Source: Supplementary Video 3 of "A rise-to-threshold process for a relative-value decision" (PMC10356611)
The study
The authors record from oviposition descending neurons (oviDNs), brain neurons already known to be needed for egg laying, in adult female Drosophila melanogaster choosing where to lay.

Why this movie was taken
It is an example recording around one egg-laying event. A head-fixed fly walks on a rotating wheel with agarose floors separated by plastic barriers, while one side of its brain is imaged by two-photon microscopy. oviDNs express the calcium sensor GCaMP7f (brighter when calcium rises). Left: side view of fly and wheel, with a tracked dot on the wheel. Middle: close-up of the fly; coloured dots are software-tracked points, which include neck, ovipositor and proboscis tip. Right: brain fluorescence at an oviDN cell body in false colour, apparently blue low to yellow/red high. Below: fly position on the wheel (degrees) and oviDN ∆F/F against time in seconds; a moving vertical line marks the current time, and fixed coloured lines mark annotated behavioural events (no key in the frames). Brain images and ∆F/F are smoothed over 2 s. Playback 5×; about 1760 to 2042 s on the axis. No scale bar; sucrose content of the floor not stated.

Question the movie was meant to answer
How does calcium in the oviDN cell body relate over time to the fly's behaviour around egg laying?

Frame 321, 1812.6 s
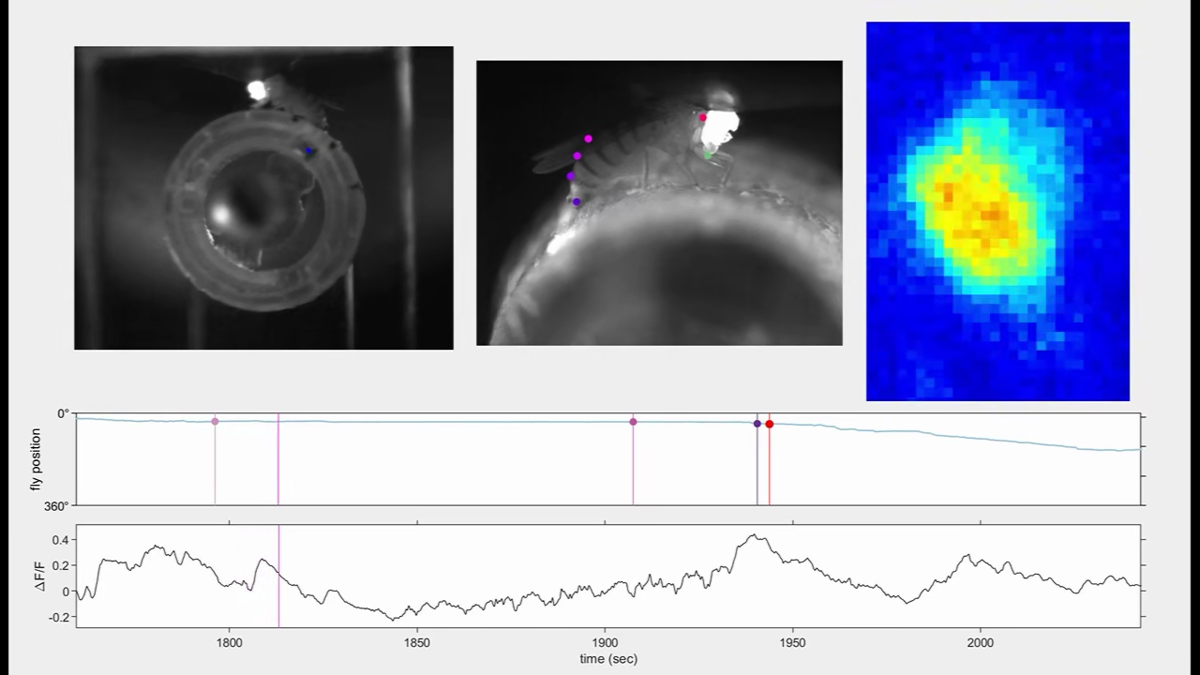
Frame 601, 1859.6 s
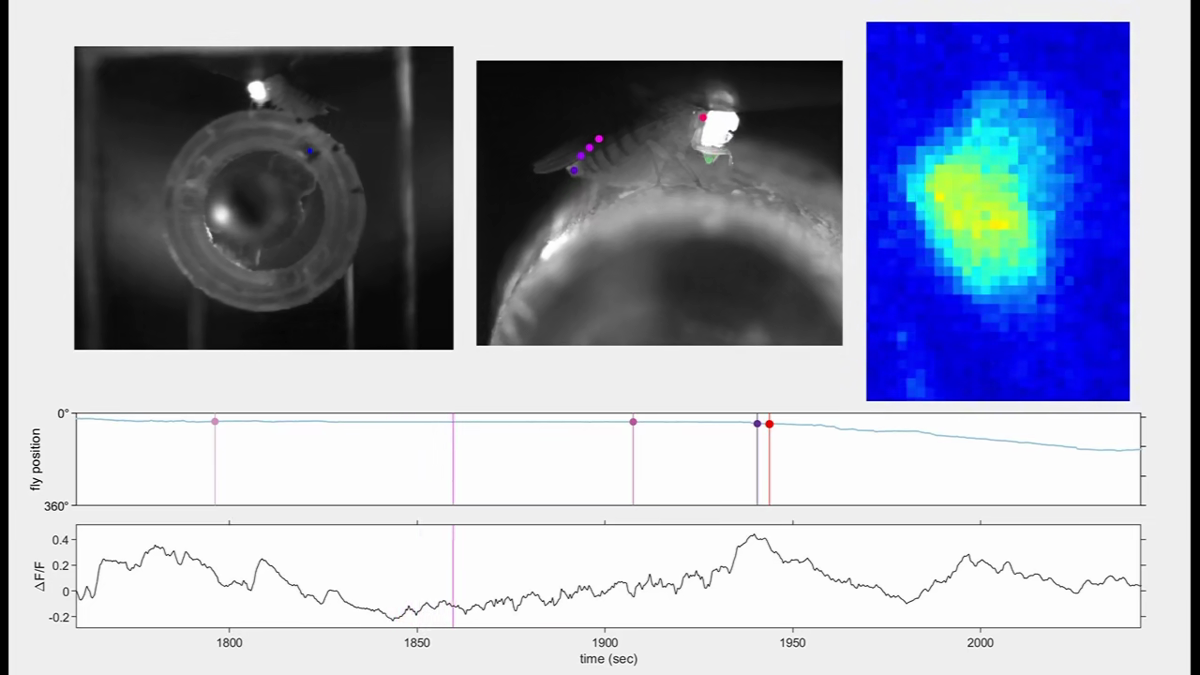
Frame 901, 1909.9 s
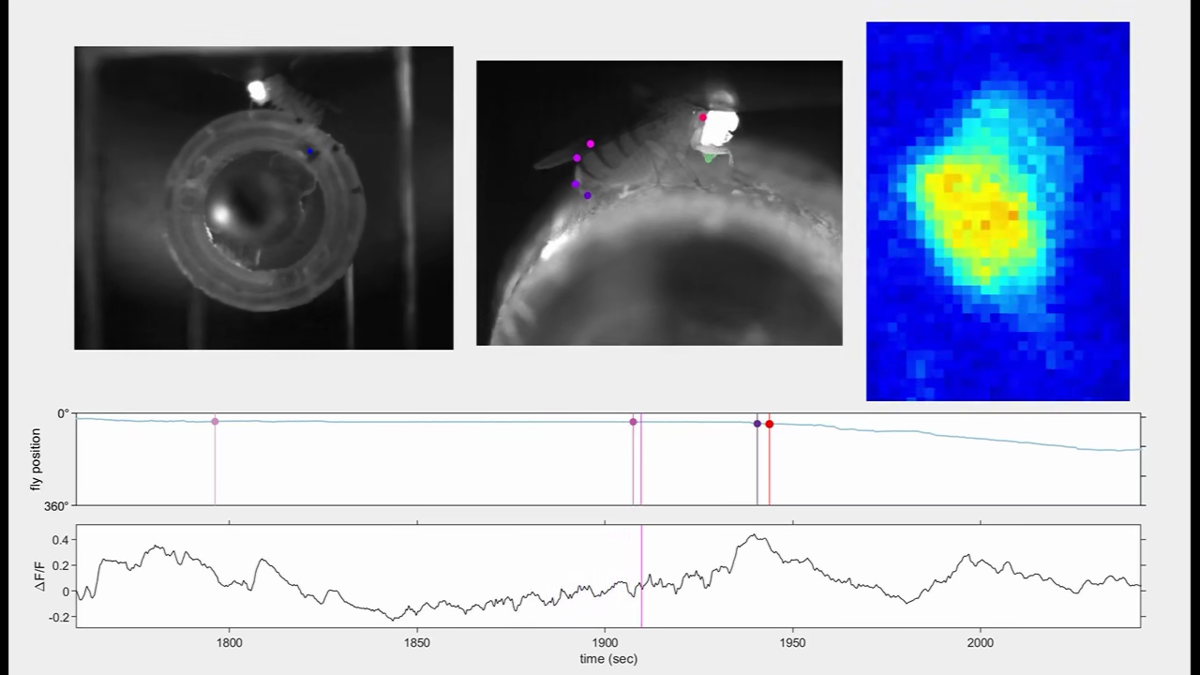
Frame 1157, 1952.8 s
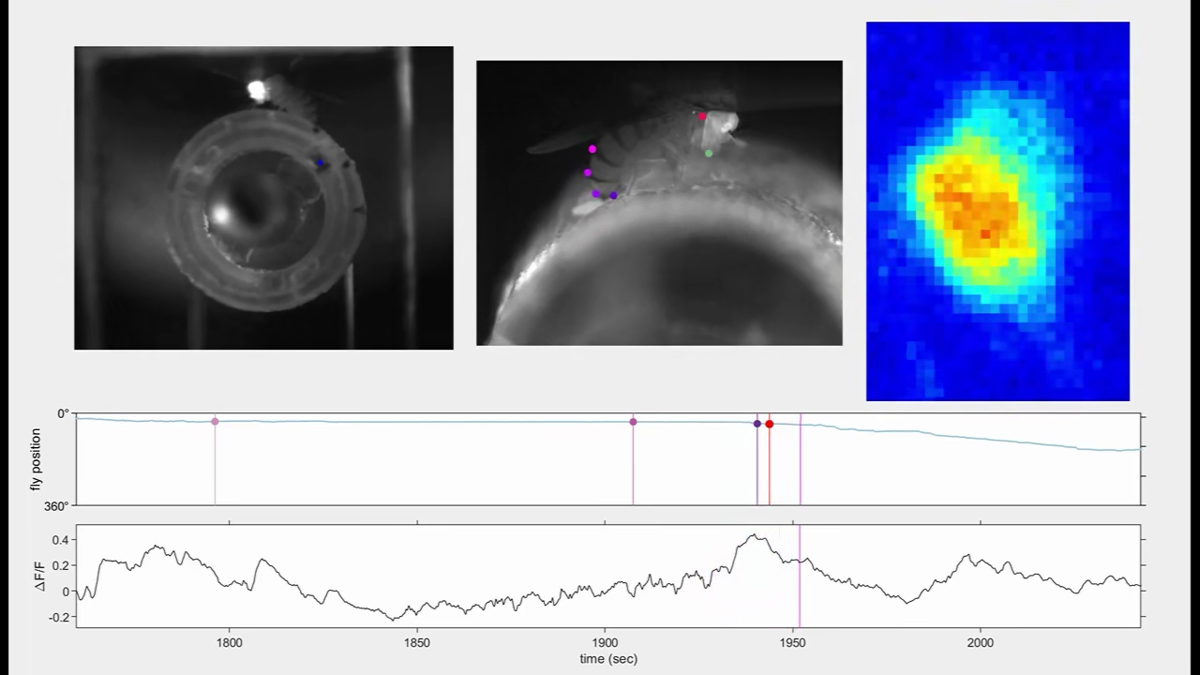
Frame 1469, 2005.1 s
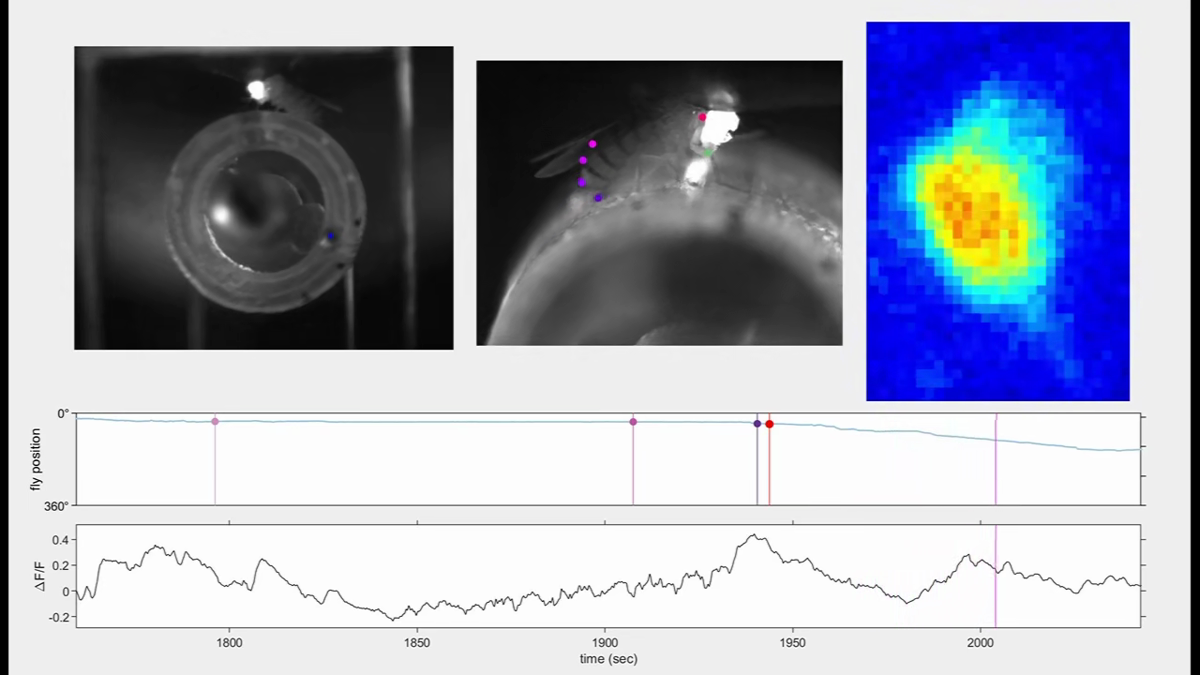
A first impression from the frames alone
OviDN calcium climbs for almost 100 s from a trough at the end of the stretch and peaks just before the final bend and egg emergence. Frames: ∆F/F reaches about -0.2 near 1843 s as the stretched abdomen begins to shorten, creeps upward, steepens near 1934 s and peaks at about 0.44 near 1940 s. The final bend and the egg follow, with calcium already falling. Knowledge: GCaMP7f kinetics are seconds or faster, so a ramp this slow must reflect slowly changing input or cell state. Inference: the ramp could be a graded drive toward laying that is released at a threshold, with ovulation resetting it. The event lines have no key, ovulation is not visible, and this is one egg.

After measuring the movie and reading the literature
Egg-laying neuron calcium climbs, peaking at laying
In one fly laying one egg, calcium in a brain neuron that commands egg laying fell while the egg was being readied inside the body, climbed for about 95 seconds, and peaked as the abdomen bent to lay, exactly as the source paper reports.

What cannot be shown here comes first. One egg cannot test a threshold, and this movie does not show that ovulation causes a reset. The reader's variance test needs many eggs, and I found no such comparison in the passages read. The paper's single traces scatter widely at the bend.

The observation itself is real, and is the paper's own example. In this egg calcium falls to -0.23 at 1843.4 s, climbs at about 0.0034 per second, surges from about 1930 s and peaks at 0.44 at 1939.8 s. Separately decoded soma brightness agrees (r 0.98). Two slopes fit better than a line, an exponential or a step. A dip followed by a peak at laying is seen in 2 of 2 spontaneous eggs; the smooth climb is seen in 1 of 3 movies. Video 4 rises, falls back by 0.27 and surges; Video 5 steps up and its peak is light-driven.

Two corrections to the first report. About two thirds of the climb comes before search begins, so it starts as recovery from the ovulatory dip (key). The peak leads bend completion by only 0.7 s, inside the smoothing, and the soma is still bright at deposition, so a fall before the bend is not shown in this egg; the paper's mean shows a lead of about 3 s.

Measurements against a neural reading: the background rises with the trace, though 25 times less, and removing a brightness-weighted centroid cuts the correlation from 0.99 to 0.59. Posture correlates in several windows (r up to 0.77 in size). Yet calcium climbs through 1860-1890 s while length varies by 3.9% and angle by 2.2 degrees. Calcium also reached 0.35 at 1780 s, before ovulation, without a laying bend.

The interpretation is partly supported. Rise to threshold rests on the paper: 43 traces, light-evoked bends only above about 0.32, and two- to threefold longer search after hyperpolarisation. The reset is seen only as timing. The paper adds that somatic calcium lags firing and that the threshold may lie in axon terminals or downstream.

The same egg is Fig. 1g left, enters Fig. 4e-f, and is called a monotonic rise in the text. The nearest outside paper opened is on zebrafish saccades. Only a late change of slope in one egg is left, and neither other movie repeats it cleanly, so the score is low.

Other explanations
1. Posture or movement feedback as the main cause: about 15%. For: r 0.55 with neck-to-tip length and 0.66 with tip angle over 1862-1938 s; r -0.75 and -0.77 as the abdomen shortens over 1843-1862 s; r 0.52 with angle even in the quiet stretch 1860-1890 s; whole-movie r with angle 0.19; the paper reports correlation with abdominal movement. Against: in 1860-1890 s length and angle vary by only 3.9% and 2.2 degrees while calcium still climbs at 0.0033 per s; length correlation changes sign between windows and is 0.02 overall; stimulating oviDNs causes bends.
2. Recovery from ovulatory inhibition plus a separate late trigger: about 35%, compatible with the main account. For: two-slope fit in this egg; Video 5 is step-like; two thirds of the climb precedes search. Against: one egg; in Video 4 the two-slope fit is poor; the paper's search-only mean still rises for about 40 s.
3. Focus, brain movement or bleaching as main cause: about 7%, raised after a check. For: the centroid and background results above. Against: background change is about 4% of the soma change, soma shape is kept, bleaching would lower the signal, and the paper motion-corrects its frames and sees the same dip and rise in 43 traces.
4. A step that averages into a ramp: rejected for this egg (SSE 2.53 against 0.40); it fits Video 5 best, so it is open for other eggs.

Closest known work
Nearest, opened: PMC10356611, the source paper, with the same egg and the same claim; what is left is only the late change of slope in one egg. PMC8260785 (opened): zebrafish hindbrain neurons ramp for seconds before spontaneous saccades, fitted by ramp to threshold; same idea, other animal and timescale. PMC10713638 (opened): abdominal ganglion neurons needed to execute the oviDN command; downstream, no oviDN ramp in the passages read. PMC12447867 (opened): connectome inputs to oviIN; no such recording in the passages read. PMC9616500 (not opened, abstract opening): behavioural expectation guiding egg laying. PMC8860451 (not opened, abstract opening): dopamine ramps over seconds before self-timed movement in mice.

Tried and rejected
Step, line and exponential for this egg. Display saturation (none). Posture as sufficient cause (quiet stretch still climbs). Background leakage as main cause (0.012 against 0.30). Centroid regression as a clean motion test: it is confounded by brightness, so it neither clears nor convicts. A clear lead of peak over bend: not resolvable with 2 s smoothing and imaging near 1.5 Hz. Video 5's peak as independent evidence: it is light-driven. A general two-phase rise: not repeated in Videos 4 or 5.

